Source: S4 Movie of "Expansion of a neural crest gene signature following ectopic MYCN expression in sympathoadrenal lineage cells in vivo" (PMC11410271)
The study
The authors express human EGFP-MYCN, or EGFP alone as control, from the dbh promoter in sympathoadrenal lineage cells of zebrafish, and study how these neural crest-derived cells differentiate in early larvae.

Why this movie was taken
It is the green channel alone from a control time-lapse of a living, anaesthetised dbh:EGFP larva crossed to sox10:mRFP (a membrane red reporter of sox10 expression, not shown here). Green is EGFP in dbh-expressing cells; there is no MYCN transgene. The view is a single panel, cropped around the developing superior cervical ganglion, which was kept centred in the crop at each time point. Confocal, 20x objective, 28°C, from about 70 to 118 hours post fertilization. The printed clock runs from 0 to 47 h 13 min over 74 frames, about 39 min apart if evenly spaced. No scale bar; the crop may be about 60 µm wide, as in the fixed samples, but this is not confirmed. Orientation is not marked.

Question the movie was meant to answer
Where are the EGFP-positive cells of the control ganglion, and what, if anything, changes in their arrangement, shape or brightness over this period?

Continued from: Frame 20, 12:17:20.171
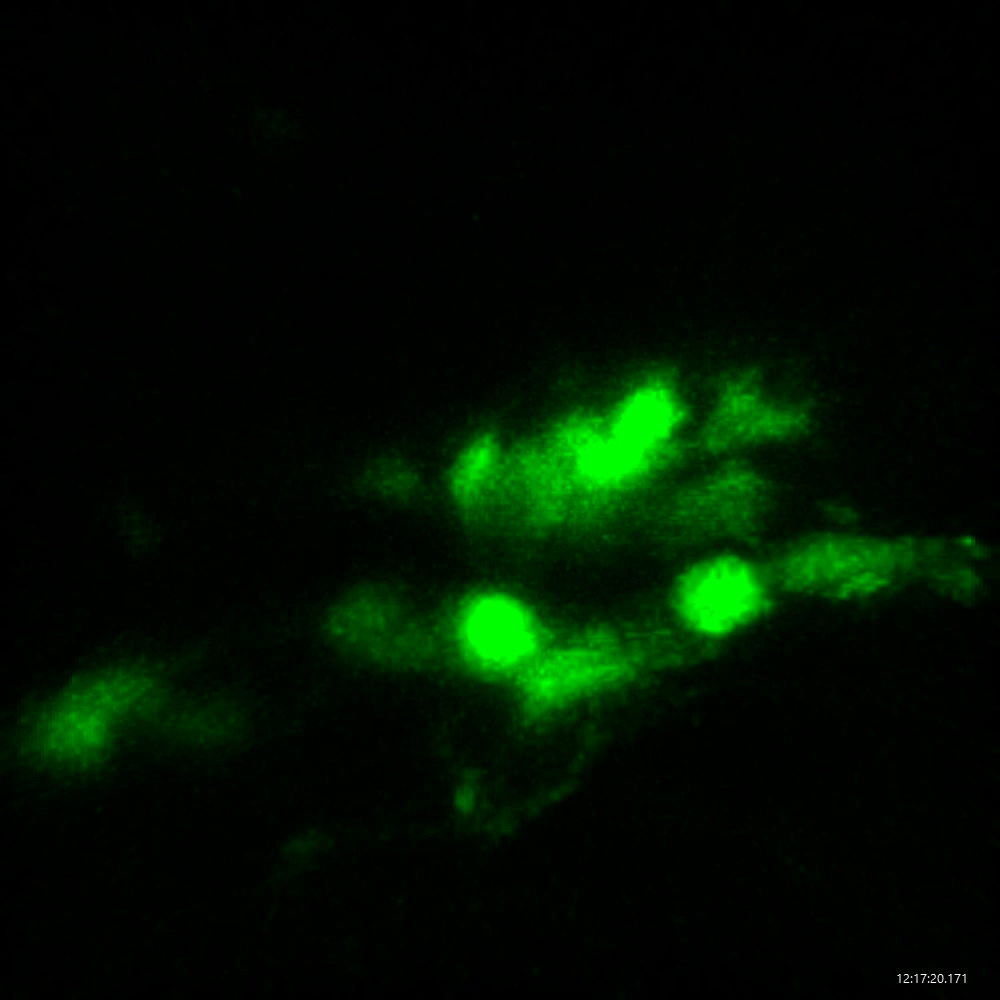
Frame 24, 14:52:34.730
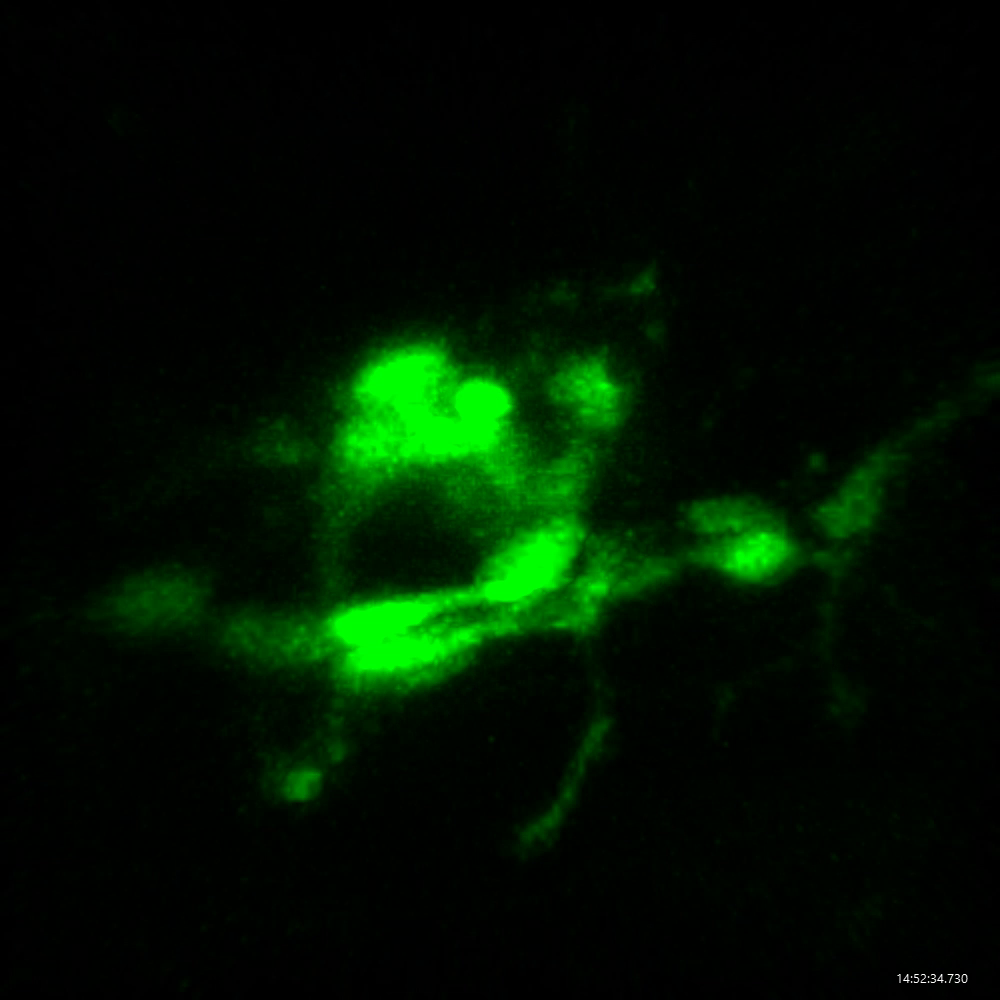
The ganglion now draws its cells closer while they put out neurites, so gathering and neuronal maturation proceed together. The chain's leading cell goes from round to drawn out alongside the neuron-like cell, and fibres link this pair to the oval cell as their gap narrows, mostly in the last 80 minutes. Cell bodies moving along shared processes would explain this, although tension or tilt could contribute.

Beneath the oval cell, a thin process appears, roughly doubles in length in the next step, then persists as a slender thread. This stepwise extension is better evidence for neurite growth than the earlier fleeting fibres, though its parent cell is uncertain.

The upper cells also pack closer, ending with a small, bright round body against a broader mass. Whether it is a rounded cell, a fragment or overlap is unclear, and no division is resolved.

The final shift carries the chain's end cell out of view and brings in a branched, process-bearing cell at the opposite end, so neither marks loss or recruitment.

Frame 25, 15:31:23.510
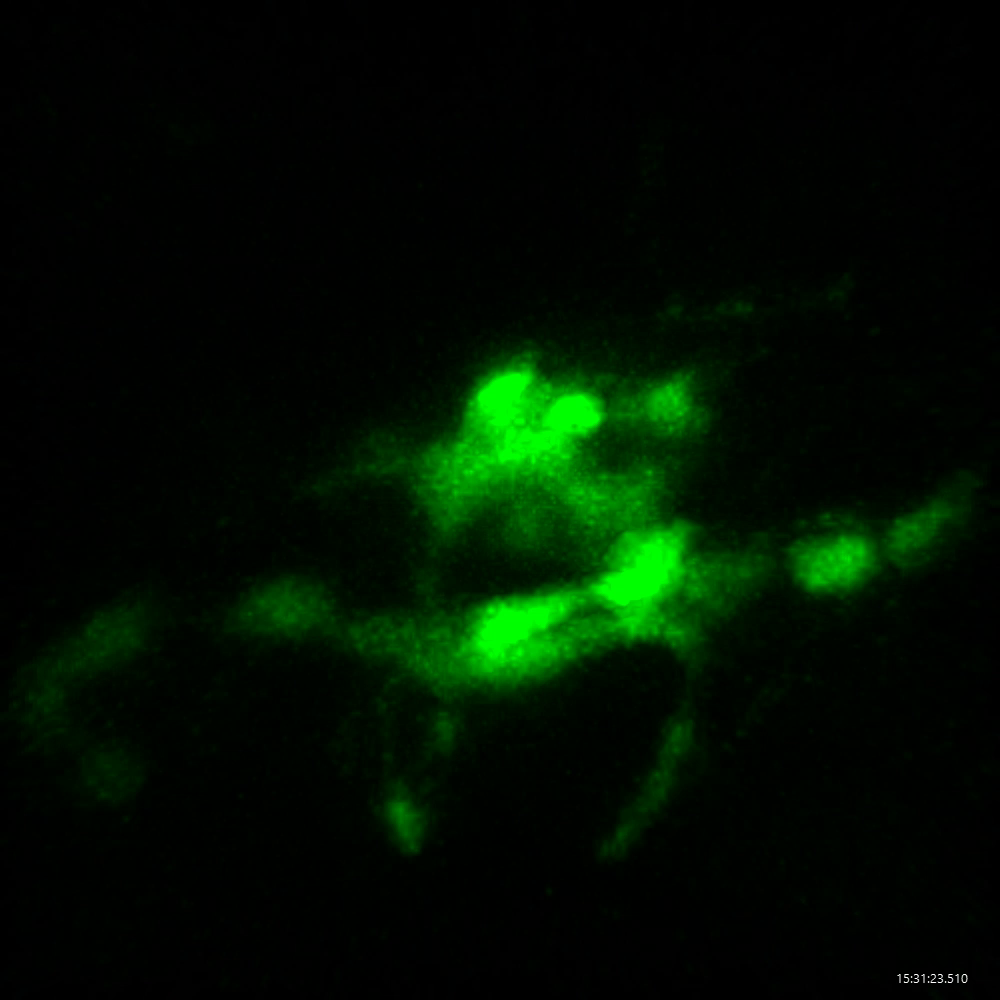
The ganglion keeps its cells and their EGFP, while the whole group appears shorter along its long axis. Beyond the shared shift, cells at the chain end are displaced most and those at the opposite end least, in a nearly smooth gradient. In the wider view the spinal nerves shift by about the same amount as the cells, with the same slight gradient, so the shortening of this step is mostly tilt of the larva or of the view and not migration. It does not undo the earlier gathering, which took place while the nerves kept a constant spacing.

The thread beneath the oval cell keeps its length, so its extension has paused. Below the neuron-like cell, another process reaches farther from the bodies and its rounded tip becomes elongated. That may be neurite growth, though its base is faint.

The small round body above persists beside its bright partner, with a clearer notch between them as the surrounding mass dims. This favours a distinct cell or lobe over a passing fragment, without showing division.

Dim bodies reappear beyond the chain, confirming that the end cell's disappearance was only loss from view.

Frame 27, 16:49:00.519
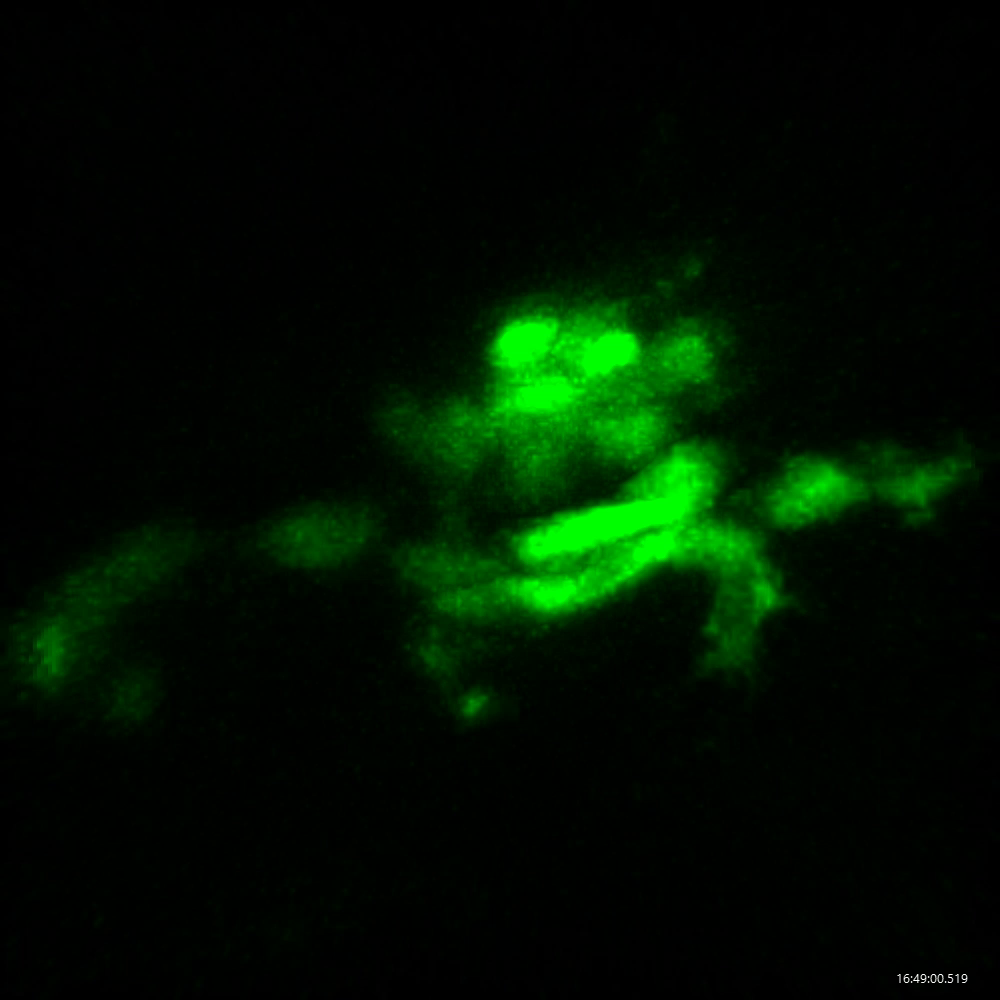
The ganglion's cells withdraw exploratory processes and align their bodies, while their EGFP stays strong. The thread beneath the oval cell first shortens from roughly 26 to 12 µm, leaving a stalk with a swollen tip, so its pause gave way to retraction. A broad, curved arm with a ragged, spiky edge then occupies the same place and reaches about as far as the stalk did. The dim body beside the oval cell disappears as the arm forms, so its soma may have moved into its process, or the process widened; a cell emerging from behind others remains possible. The process below the neuron-like cell shortens by about half in the first step and then only thins, so its earlier reach was not lasting outgrowth.

The chain's leading cell and the neuron-like cell now resolve as two slender bodies lying side by side, one overlapping the oval cell. Such alignment would suit cells sliding along each other.

Above, the small body stays distinct as its gap widens slightly, and a third bright body resolves beneath, favouring several packed cells over an observed division.

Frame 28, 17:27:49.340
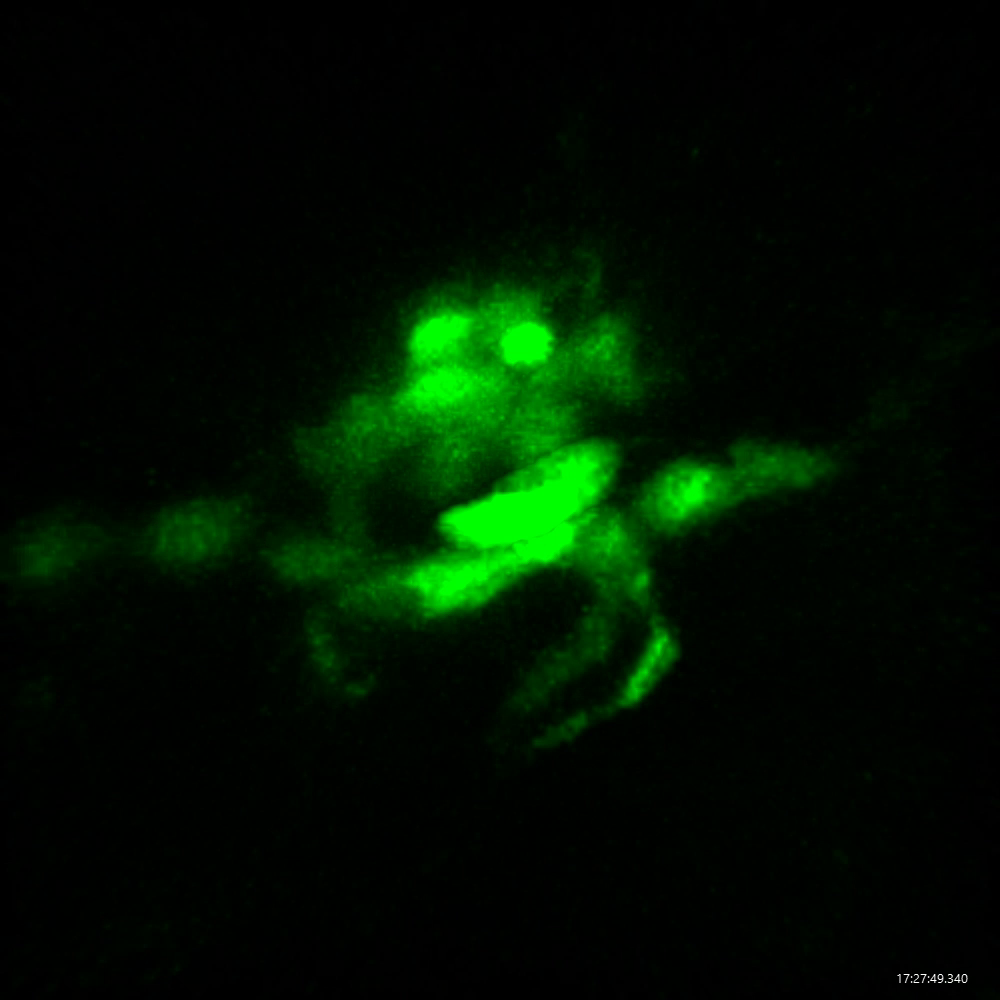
One EGFP-positive cell is probably extending its neurites again as it remodels the broad arm beneath the oval cell. After allowing for the shared shift, that arm gives way to two slender, curving branches: one faint, the other narrow, with a bright segment tapering well beyond the arm's earlier end. A broad, spiky front resolving into thinner neurites would fit this, and the earlier shortening would then be a pause in exploration. A new viewing depth could reveal pre-existing fibres, and the parent soma remains unclear. The process below the neuron-like cell instead fades to a faint hook, without clear growth.

The slender body and the oval cell now appear as one broad spindle, with only a thin dark line separating it from the cell below. Close packing and saturated EGFP can hide a boundary, so this is not evidence of fusion. The small upper body becomes rounder, but its centre keeps its distance from its partner; rounding alone does not show mitosis.

The large common displacement comes from re-centring of the view, since the spinal nerves barely move. What is left is a slip of 1 to 3 µm between the cells at either end and the core, too small and too uniform in direction to read as coalescence.

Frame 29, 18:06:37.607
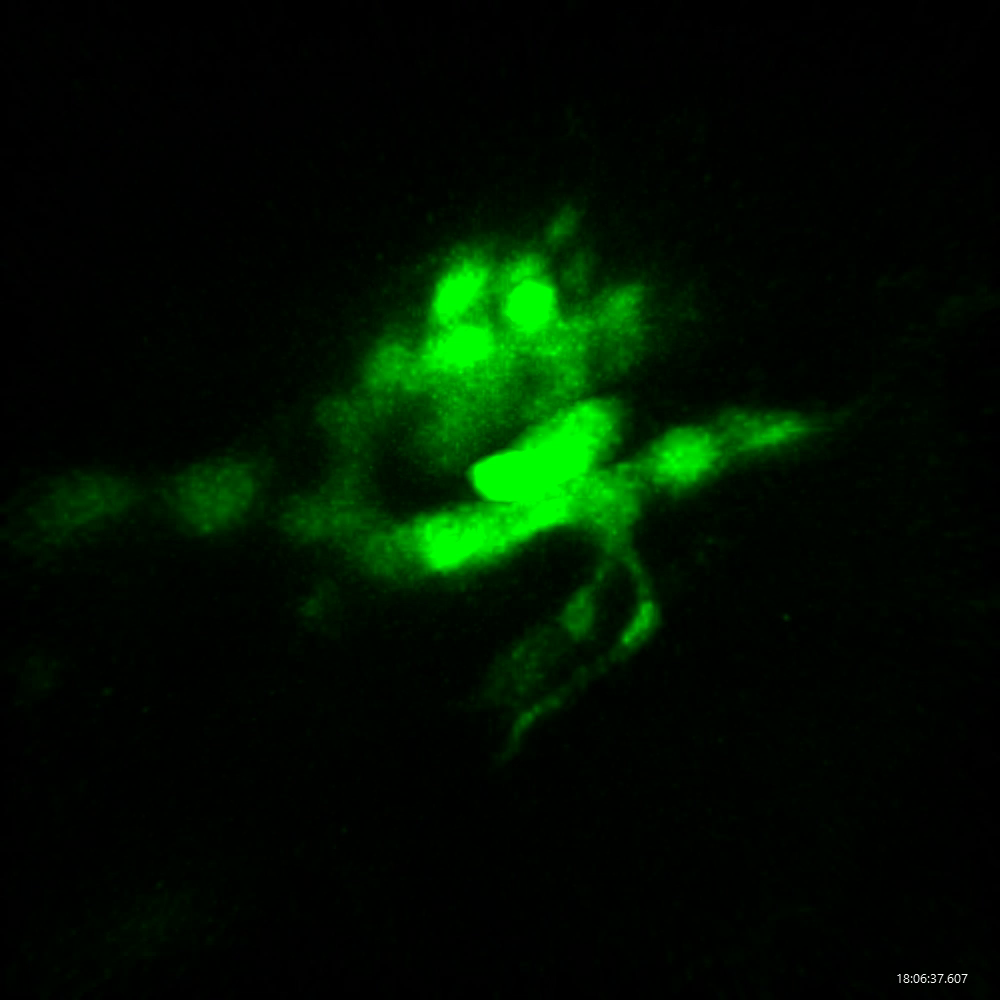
One neuron-like cell beneath the spindle keeps lengthening a neurite, supporting my reading of resumed outgrowth. After allowing for the shared shift, the narrow branch's bright segment stays nearly in place while its thin tip reaches about 2 µm farther, so added length lies mainly beyond it. The other branch now carries a discrete swelling above a dim, broad patch. Cargo moving along the neurite or a local widening could produce the swelling. Both branches converge on a dim body beside the spindle, making it the likeliest parent soma, although a faint bridge also links it to the neighbouring cell.

The broad spindle becomes shorter and blunter, mostly as its chain-side end draws in. The chain's dim cells and the two bright upper bodies shift the same way, narrowing their gap to the small round body. Mild tissue compression or tilt probably explains this, with some shape change by the spindle. The round body stays round and saturated, but a dimmer lobe now shows against its outer, dorsal side, with a fine streak beyond. It could be a separate cell coming out from behind, or the start of a process; one frame cannot exclude division. EGFP persists across the ganglion.

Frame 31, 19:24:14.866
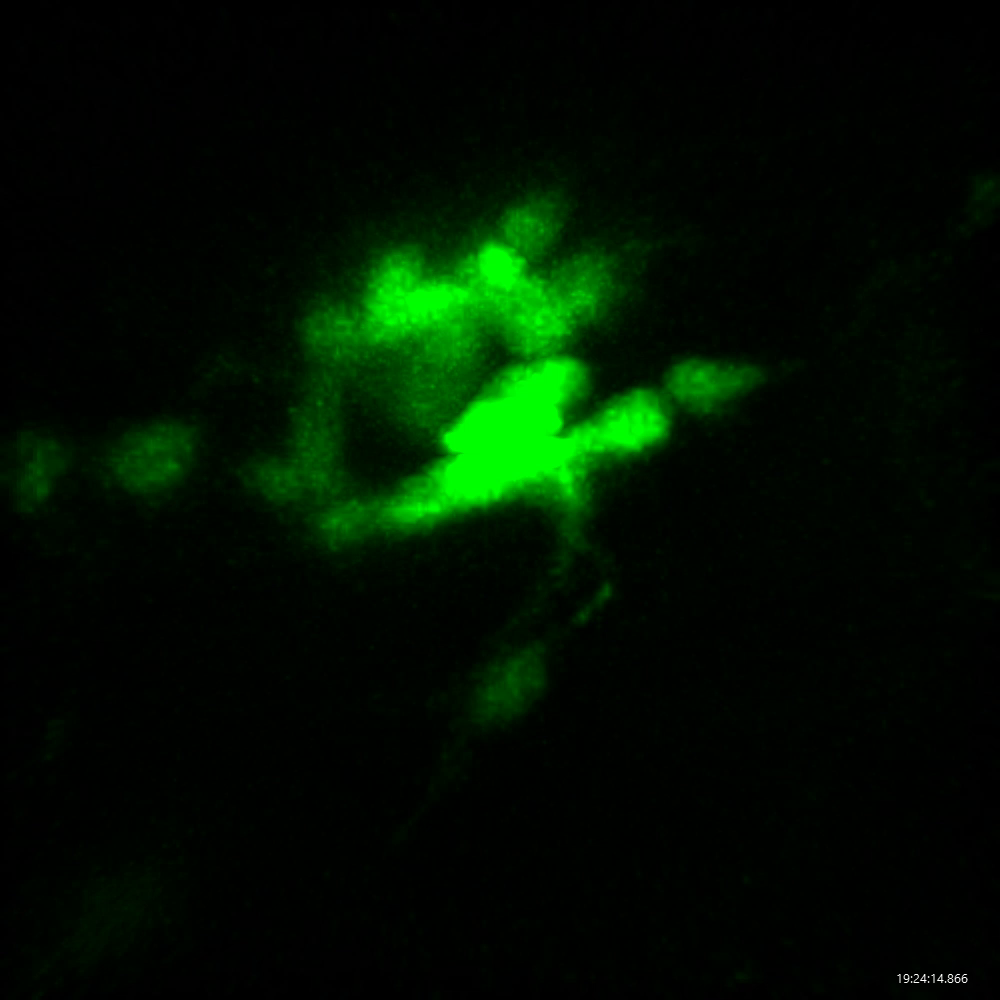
One EGFP-positive cell body may now be moving away from the ganglion along the branches below the spindle. After allowing for the shared shift, the dim patch there lengthens outward, then condenses into an oval farther from the core, with a faint fibre reaching beyond it. Its size resembles that of the chain's cells, so the discrete swelling I suggested was cargo may have been part of this body. A travelling neurite swelling could also explain it. The narrow branch's bright segment fades meanwhile, so the far fibre cannot be assigned to that branch's growth.

In the cell beneath the spindle, the brightest region moves from its chain-side end to a place under the spindle, while its dimmer tail stays anchored and tapers. This suggests soma translocation within the elongated cell, although saturation hides the boundary between them.

Among the upper cells, the dim lobe on the round body's dorsal side becomes a small body of its own, about 5 µm away centre to centre. It is clearly dimmer from its first appearance, whereas sister cells would share their EGFP, so a neighbour emerging is likelier than division; this is still the movie's most division-like sequence so far. The two bright upper bodies blur together and dim, probably as they overlap.

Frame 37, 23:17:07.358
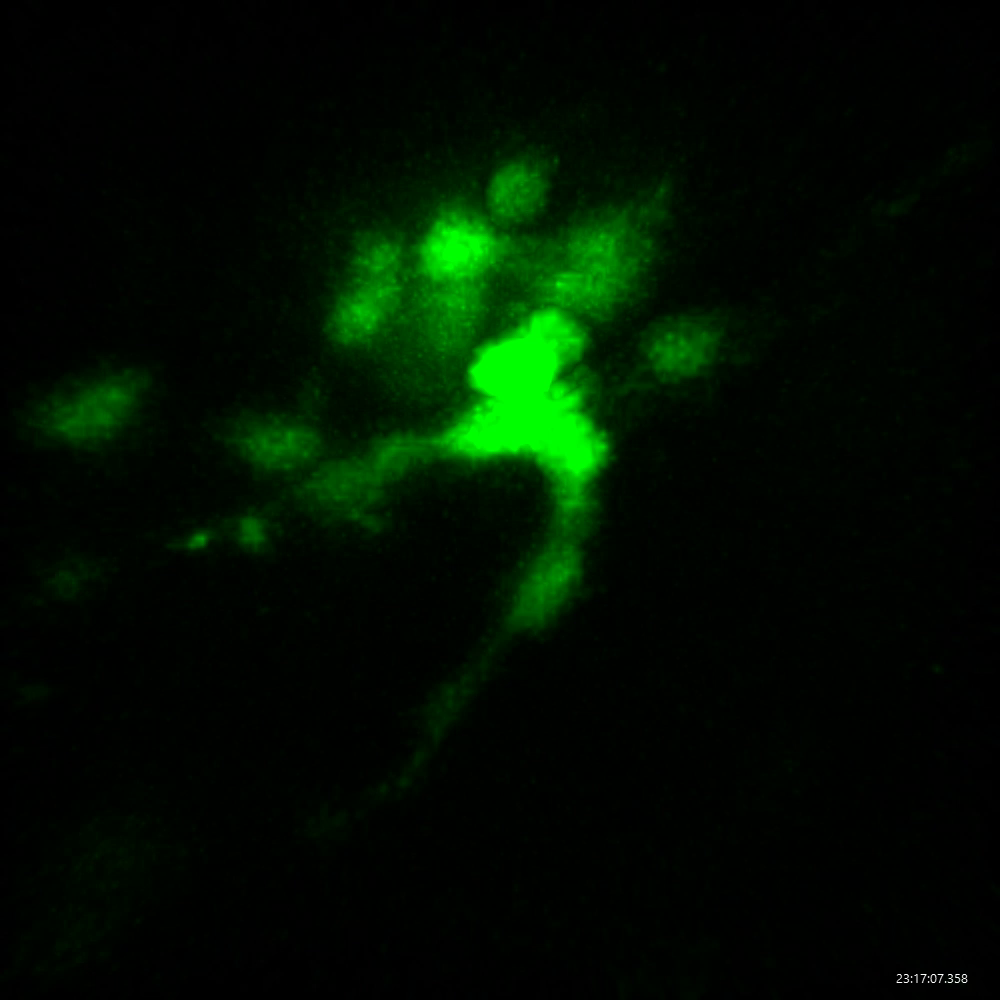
One neuron-like EGFP-positive cell rebuilds the branched arm below the ganglion into a single leading neurite. The far oval first joins a broad arm, which becomes spiky and forks near its end, then narrows into a thick shaft with a swelling and one long fibre. Allowing for the shared shift, that swelling ends closer to the core, so my earlier reading of a soma leaving the ganglion looks doubtful; a large growth cone that later consolidated fits better. The far fibre is lost from view midway, so its small net gain in reach is weak evidence for growth. The bright cell under the spindle now runs directly into the shaft, making it the likeliest parent.

The bright lobe on its side away from the chain thins and disappears early, perhaps retracted. Its opposite tail later reappears as a slender process, with beads beyond a dim body that could be varicosities.

Among the upper cells, the small dim body moves off from the once-round cell, from about 5 to 11 µm apart within two and a half hours, and then sits alone at the dorsal edge; the round cell meanwhile dims and lengthens. A two-lobed body nearby also separates into two. In neither case is a mitotic figure seen, and the first pair never matched in brightness, so neighbours parting is likelier than division.

